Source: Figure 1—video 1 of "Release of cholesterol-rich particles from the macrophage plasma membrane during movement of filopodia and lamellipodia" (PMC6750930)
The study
Earlier work showed that cultured macrophages have ~30-nm cholesterol-rich particles, derived from their plasma membrane, on the surface around them. The authors combine live-cell microscopy, scanning electron microscopy (SEM) and other methods to ask how these particles come to be released.

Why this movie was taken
It is the live half of a live-then-SEM comparison of the same cell. Mouse peritoneal macrophages, with no drug treatment described, were plated on poly-D-lysine–coated gridded glass-bottom dishes and filmed with a 20× objective at 37°C and 5% CO2, one image every 5 min for 24 h. The view is a single greyscale panel; no fluorescent marker is described. The white arrow marks the cell later viewed by SEM, the red arrow a region of filopodia/lamellipodia to watch, and the white dashed box the area later viewed by SEM. Particles of ~30 nm are too small to see here. No scale bar or clock is visible in the first and last frames.

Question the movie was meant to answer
How do the marked cell and its filopodia and lamellipodia behave over the day, particularly in the area later examined by SEM?

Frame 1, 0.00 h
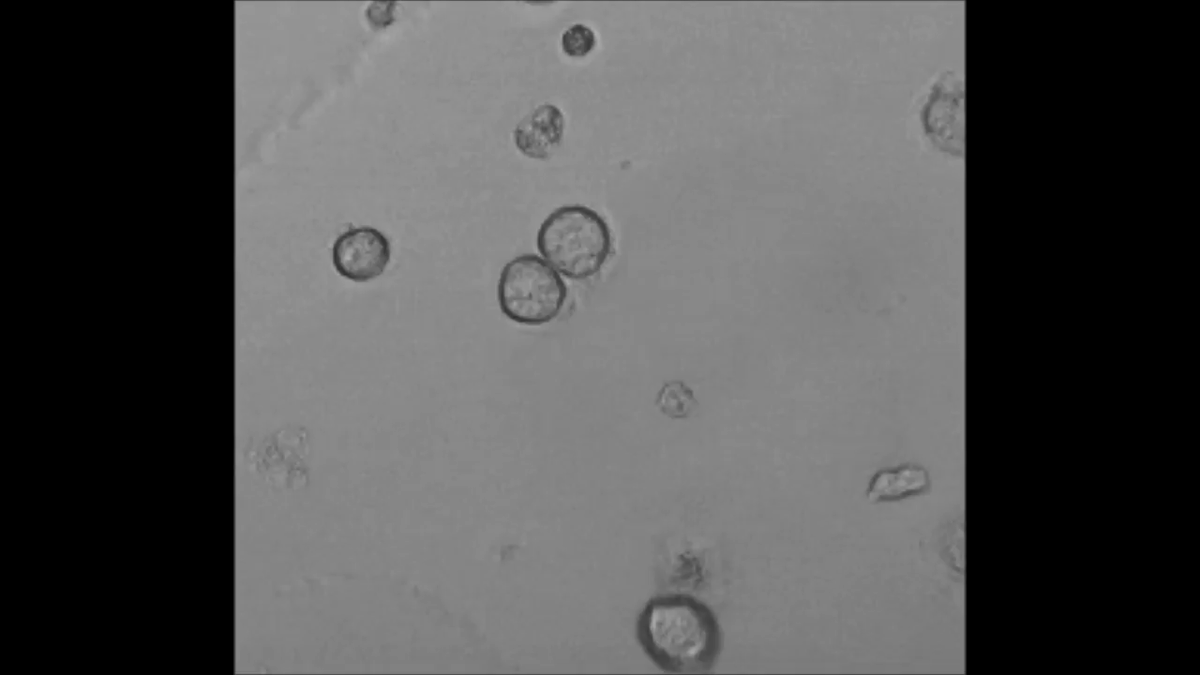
These mouse peritoneal macrophages are at an early, barely spread stage: attached or settling on the poly-D-lysine, but not yet flattened. Most of the larger cells are round, with a sharp refractile rim and granular cytoplasm, including a touching pair and a lone cell beside them. Only faint, ragged fringes beside the pair hint at thin membrane reaching onto the glass, and the ground below the pair is empty. The smaller, grainy bodies may be other peritoneal cells, dying cells or debris; without markers I can't tell.

Poly-D-lysine holds the negatively charged cell surface electrostatically. From work on other macrophages, spreading then depends on actin: branched networks push out sheet-like lamellipodia, bundled filaments extend filopodia, and adhesions anchor both while myosin pulls them back. Where adhesion outlasts retraction, membrane can be pulled thin or left behind, one plausible way for plasma-membrane particles to reach the substrate, though budding or secretion are alternatives.

The film will show where these untreated cells extend and withdraw their protrusions over a day, giving a history to the surface later viewed by SEM. The particles themselves, at about 30 nm, cannot be resolved here, and no arrow yet identifies the cell to follow.

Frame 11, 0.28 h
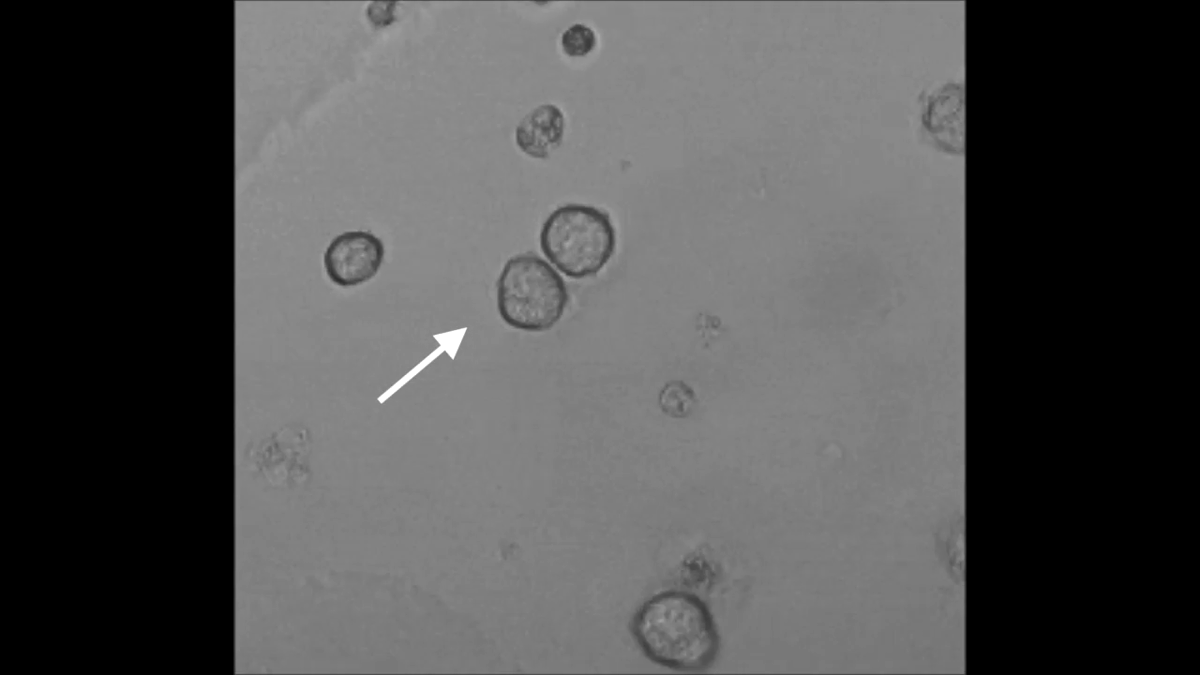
The macrophages are held on the poly-D-lysine but have not begun to flatten. The arrow now picks out the lower cell of the touching pair as the one destined for SEM. It keeps contact with its neighbour and its granular body stays compact, though its outline goes from nearly circular to slightly longer and more angular by 0.28 h. Faint fringes beside it come and go without becoming a stable lamellipodium. The lone cell becomes slightly oval and shifts by only a fraction of its diameter, which could be weak crawling or rolling on a small contact.

Such small shape changes probably reflect cortical actomyosin tension still outweighing protrusion, with few adhesions mature enough to anchor a spreading edge. The rim of the large lower cell varies back and forth, so focus could explain much of its apparent change.

The elongated body seen at the start is gone by 0.06 h, and other small bodies appear or vanish between frames, so these were probably loose and drifting, unlike the macrophages that stay put.

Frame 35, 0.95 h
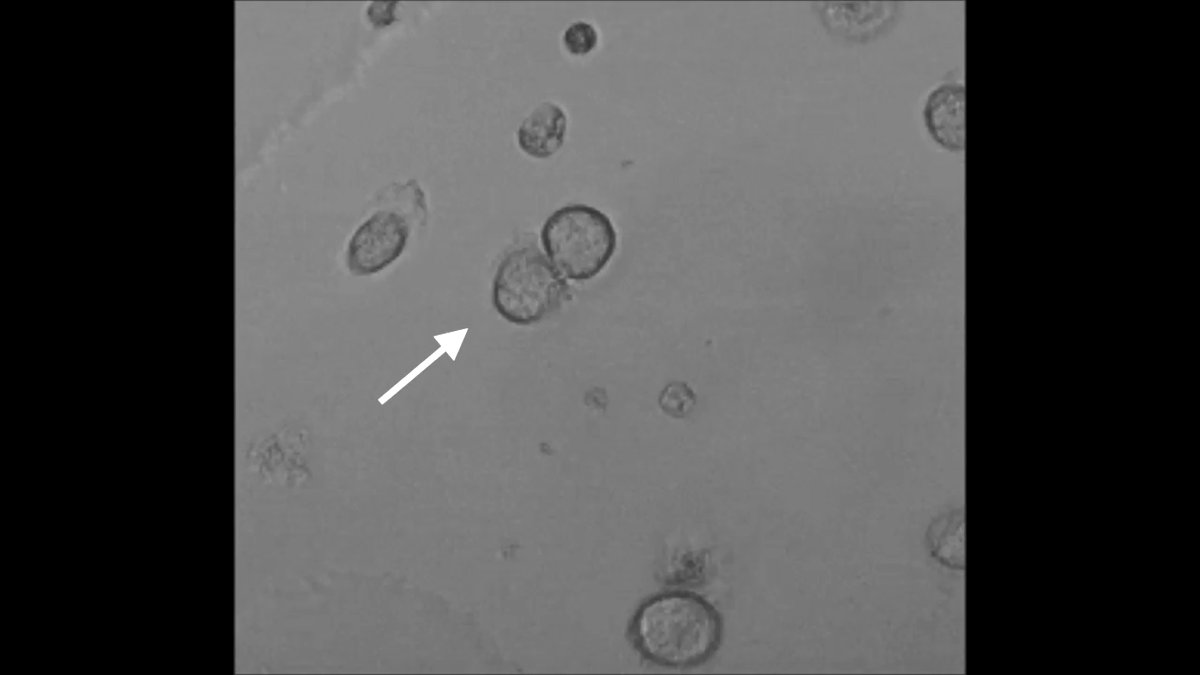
The lone macrophage begins to polarise and probes the substrate with a thin lamellipodium. It pushes a ragged sheet out on the side facing the pair by 0.39 h, enlarges it by 0.50 h, loses it by 0.61 h, then re-extends it at 0.73 and 0.95 h. At 0.84 h only a faint patch is visible there, and at 0.89 h a veil comes out of the opposite end instead, so its polarity is not yet fixed. Its body elongates and advances about half its length toward the pair, so active crawling now explains its movement better than passive rolling.

The marked cell also protrudes, but its fringes change sides; by 0.95 h it has a veil on its far upper side and a ruffled edge beside its neighbour, which stays round.

Loss within minutes suggests that branched actin pushes membrane out faster than adhesions stabilise it, letting retrograde flow and myosin withdraw it. The patch at 0.84 h could be membrane left behind, or a tip still joined by a sheet too thin to see.

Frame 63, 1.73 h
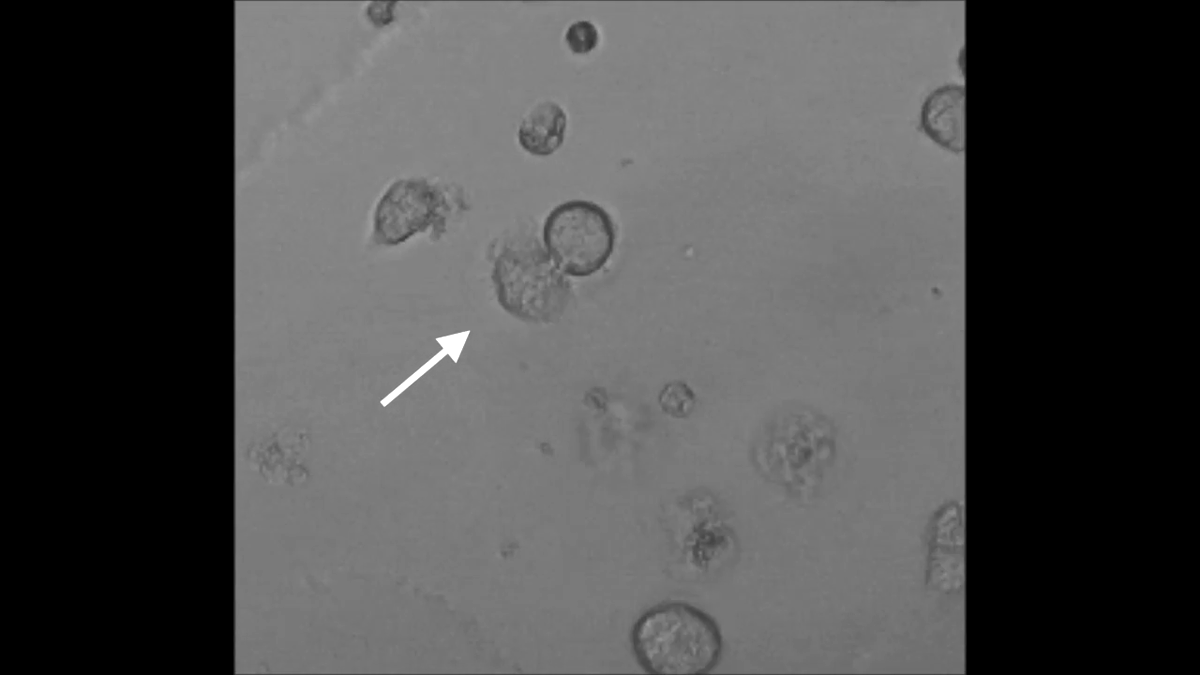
The marked macrophage is starting to flatten, after more than an hour of protruding and withdrawing. It keeps remaking a veil on its upper side, rounds up with little fringe at 1.20 h, then gradually loses its sharp rim until, by 1.73 h, its body is broader and its edge ragged. Its neighbour keeps a crisp round rim throughout, so focus alone is unlikely to explain this. Probably more adhesions now hold against cortical tension, though one frame cannot show the spread is stable.

The lone macrophage nearly loses its front by 1.20 h, rebuilds it by 1.48 h, swings it toward the marked cell by 1.59 h, and then broadens behind a dense ruffle. It has crawled about half its length, trailing a tapered rear. Its isolated frontal patch at 1.34 h preceded a larger ruffle there, favouring a tip joined by unseen thin membrane over shed membrane.

The grainy body beside the large lower cell changes its veils and separates from that cell, so it may be a thin live cell rather than debris.

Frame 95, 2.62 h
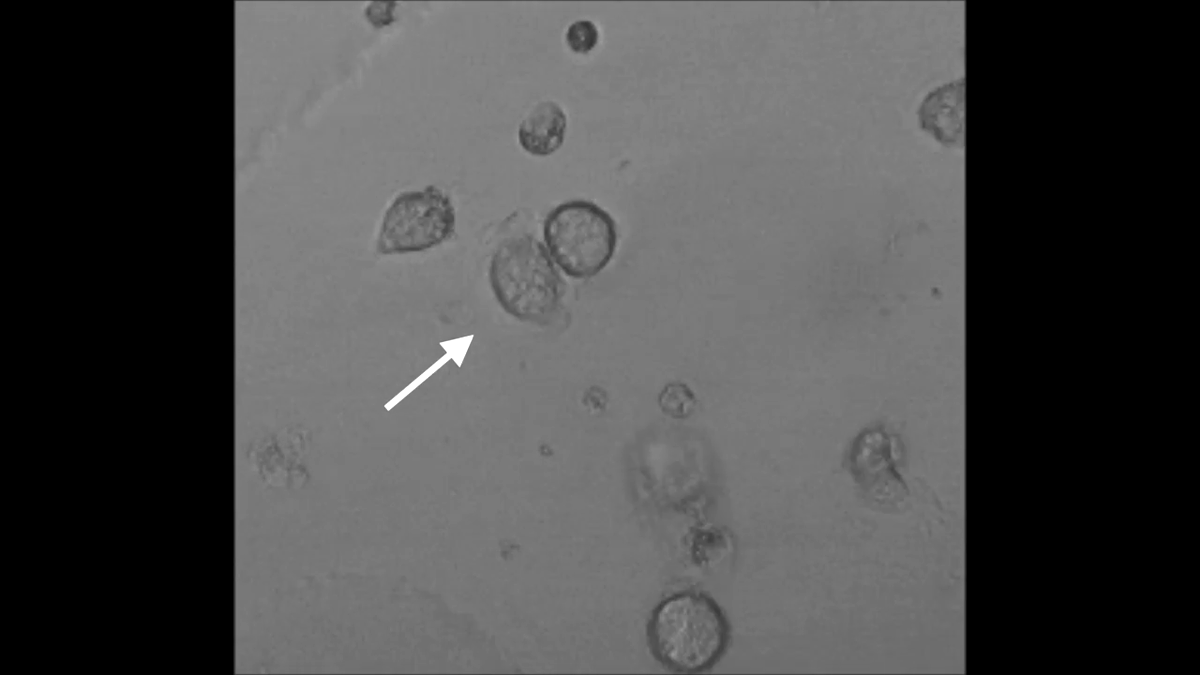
The marked macrophage has not held its flattened shape. It regains a clear rim and an oval body by 1.87 h, so the spreading at 1.73 h was another reversible attempt, not the start of stable flattening as I suggested. The cell draws its fringes in almost completely by 2.18 h, then by 2.62 h extends thin veils from both ends of its long axis. Its neighbour keeps a round body but puts out small, short-lived spikes and fringes at 1.95–2.23 h, so it too has begun to protrude. Actin-driven protrusion probably still outpaces adhesion maturation, so contraction can reverse it.

The lone macrophage loses most of its frontal ruffle by 2.18 h and regains only a short, blunt one, creeping slightly behind a pointed rear. In contrast, a cell at the far edge sends out a veil at 2.48 h and moves most of a body length that way by 2.62 h, with faint threads behind it. These could be retraction fibres, where adhesion holds membrane as the cell leaves. The round cell above it is protruding as well: ragged fringes come and go at 2.12, 2.40 and 2.57 h, and its outline turns angular.

Blurred bodies that change place between frames are probably drifting, unattached cells.

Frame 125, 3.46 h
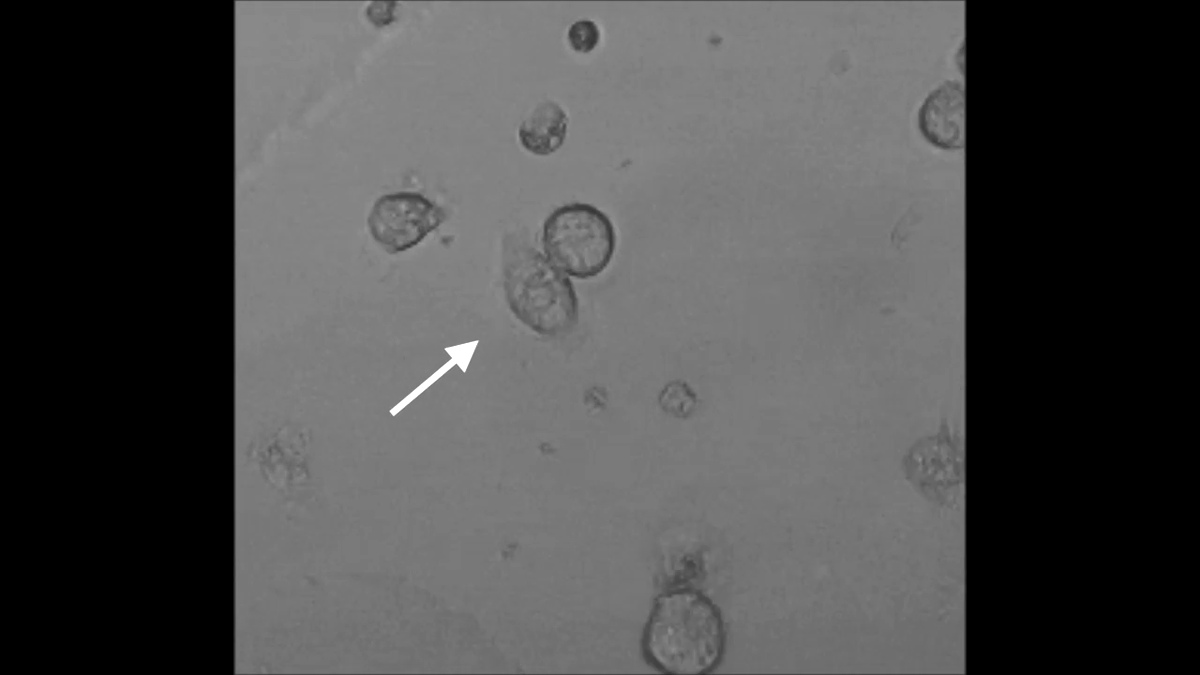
The lone macrophage leaves material on the glass as it reverses. A short tip bearing a dark knob reaches out at 2.90 h and hangs beside the cell at 2.96 h; by 3.07 h a compact speck sits apart on the glass just where that tip was, and it stays there while the body backs away from the pair. The knob was probably membrane, or a fragment the cell had picked up, held by adhesion as the tip withdrew. The old rear rounds up and ruffles shift to the upper side.

The marked macrophage is still swapping its protrusions between two ends rather than spreading. Its lower veil grows until 3.18 h, turns ragged by 3.32 h and is nearly withdrawn by 3.46 h, when a broader sheet appears at its upper end beside the round neighbour. The two fronts may be competing for actin and membrane supply.

A fast cell at the far edge trails a long, thin tail at 3.18 and 3.32 h, supporting adhesive retraction behind a crawling cell. It leaves view at times, so the flattened, spiked cell at 3.46 h may be another.

A feathery protrusion bridges the large lower cell and the grainy body at 3.07 h, and the body lies against that cell by 3.13 h, so the cell probably pulled it in. The cell at the upper edge protrudes again at 2.73 and 2.90 h, then rounds up.

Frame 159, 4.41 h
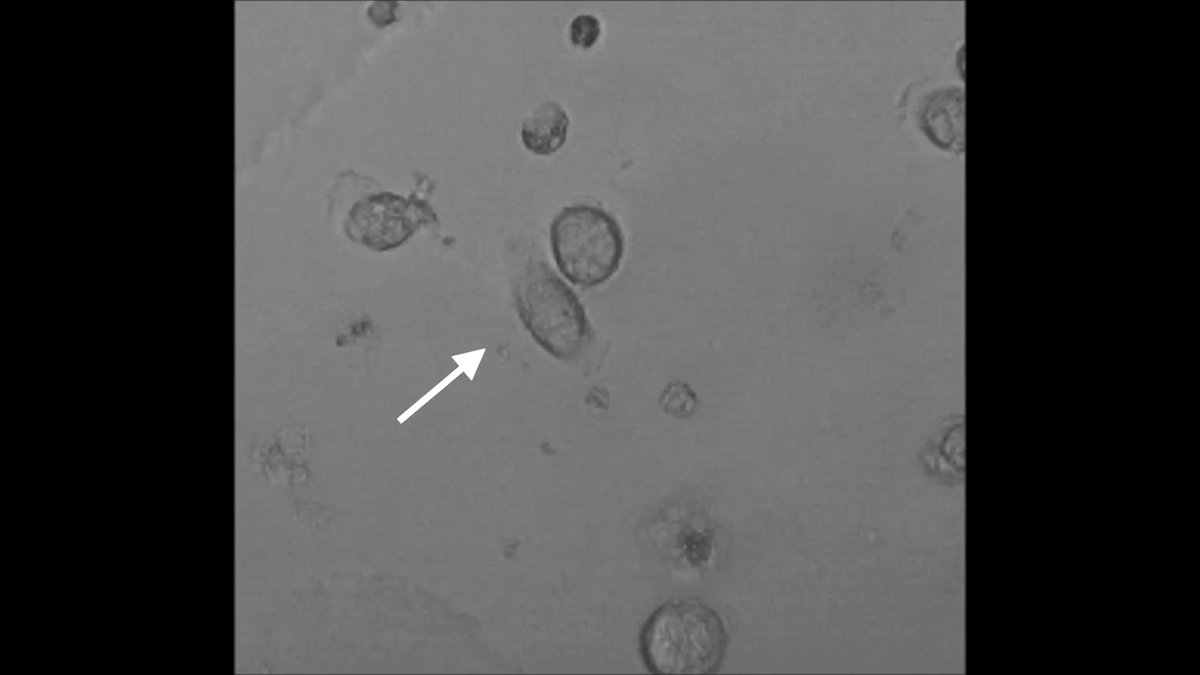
The marked macrophage is now creeping along its long axis instead of only swapping fronts. It keeps thin sheets at both ends, but its lower one is rebuilt repeatedly, with a ruffled edge at 4.10 h and ragged streaks at 4.41 h, and the body slides about a quarter of its length that way, past its neighbour. A faint patch beyond its upper end could be membrane held by adhesion or the tip of an unseen veil. The neighbour, whose body was round until now, becomes slightly oval and drawn toward the contact, with small fringes as seen before.

The lone macrophage continues its reversal: a small fringe on the side away from the pair grows into a broad lamellipodium by 4.41 h, while a ragged tail lags behind, probably held by adhesions. The speck it left near its old front stays put as the cell leaves, so it is firmly stuck to the glass.

The grainy body pulls away from the large lower cell, nears it again at 4.10 h, then shows a dense core within a thin sheet. That could be a thin live cell, or a dead one being tugged by its neighbour.

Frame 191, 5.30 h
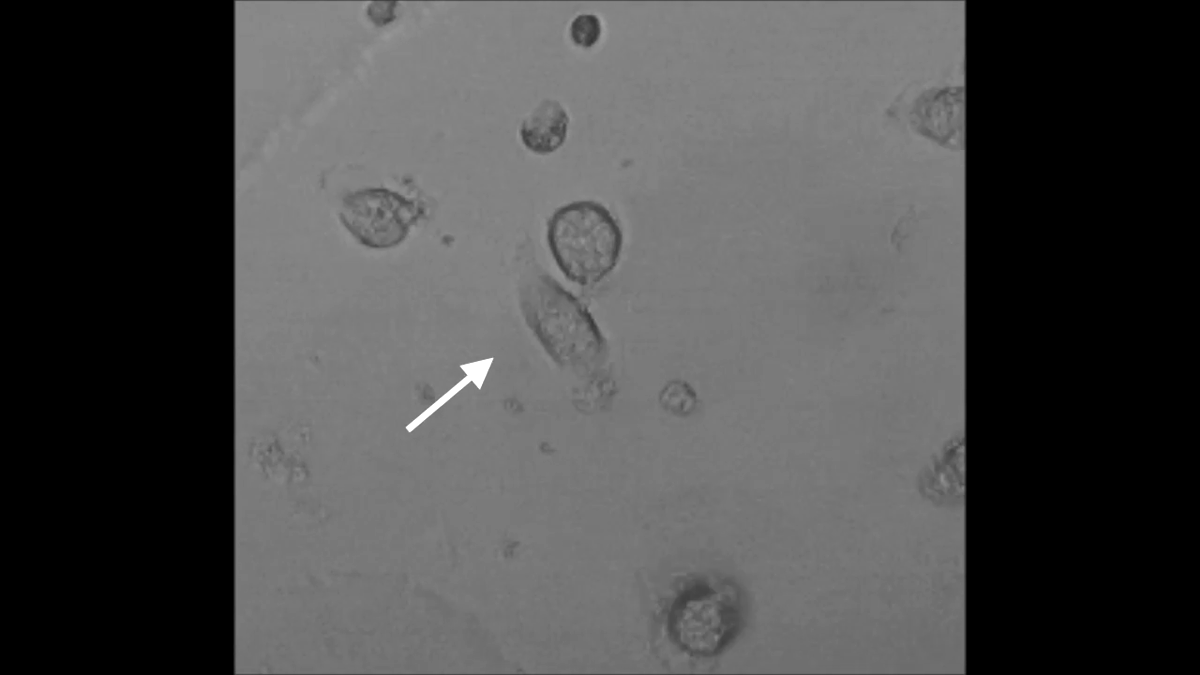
The marked macrophage is pushing its lower front onto a small stuck body, after another withdrawal. It draws in to a compact, sharp-rimmed shape at 4.86 h, sends ragged membrane toward that body from 5.00 h, and by 5.30 h has lengthened and reached it. The body had stayed put; its sudden, grainier expansion probably reflects ruffles gathering there, perhaps early phagocytic probing, though a drifting fragment landing on it is possible.

The large lower cell moves up onto the grainy body's site by 5.30 h, after touching it with a thin point at 4.86 h. The dense core is no longer visible separately, and the cell has a dark upper rim, so it may have covered, pulled in or begun engulfing it. The core had stayed almost still until 5.16 h, which weakens my case for a live cell.

The lone macrophage was not committed to its reversal: its broad lamellipodium largely collapses by 4.72 h and returns as a faint veil at 5.30 h, while its ragged tail stays and the body barely advances.

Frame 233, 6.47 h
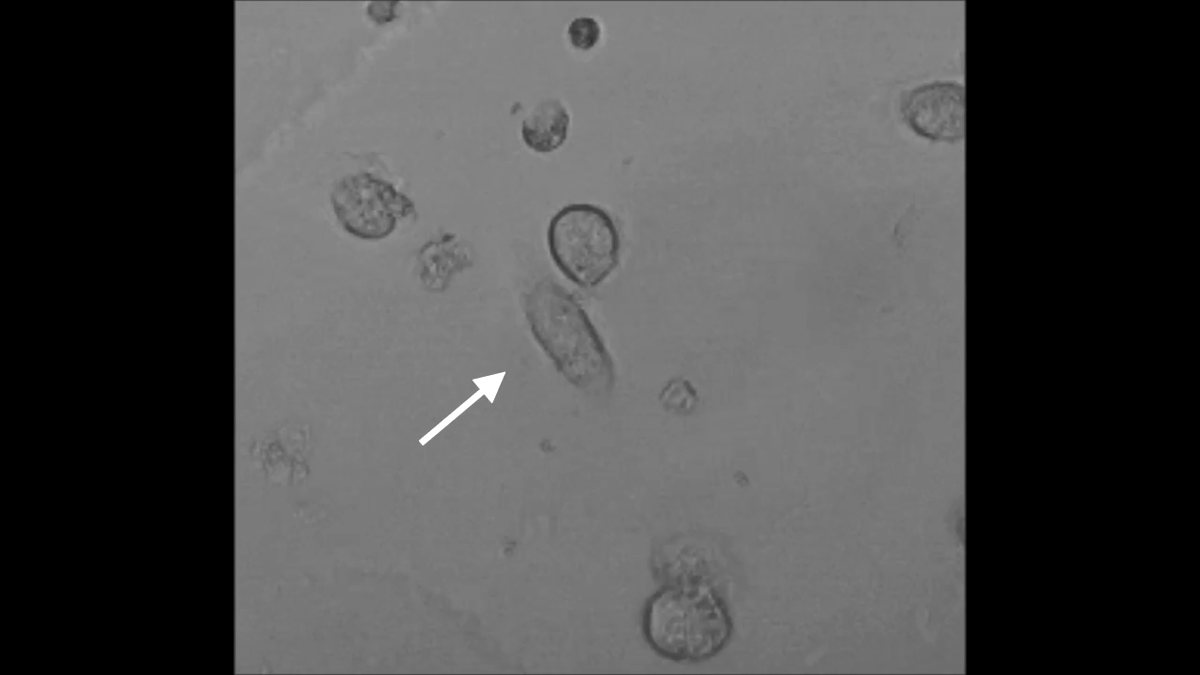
The marked macrophage takes up the small body stuck in its path. The body is still separate and compact at 5.41 h; by 5.50 h it lies within a ragged veil, by 5.80 h the grainy mass sits at the cell's lower edge, and by 6.14 h it forms a knob at the tip that then lies within the cell's outline at 6.25–6.47 h, leaving the glass bare. The grainy mass moves with the cell's edge, which favours uptake over loss by washing, though a marker would be needed to prove it is inside. Resident peritoneal macrophages are known to ingest particles with ruffles that roll over them (PMC7948798). Thin veils then come and go at both ends with little net advance, and the neighbour tapers toward their contact, perhaps pulled by it.

The large lower cell has probably done the same with the dark, grainy core. Dark grains lie at its edge at 5.41–5.47 h and a dark clump lies within its outline at 5.58–5.92 h. It then regains a crisp rim by 6.08 h with a pale, rounded sheet beside it, either its own lamellipodium or what remains of the body; the grainy mass at its edge from 6.42 h may be ruffles.

The lone macrophage rounds up and shifts slightly away from the pair, its ragged tail persisting. A grainy cluster abruptly appears over the stuck speck at 6.47 h, clear of that tail, so it probably drifted in.

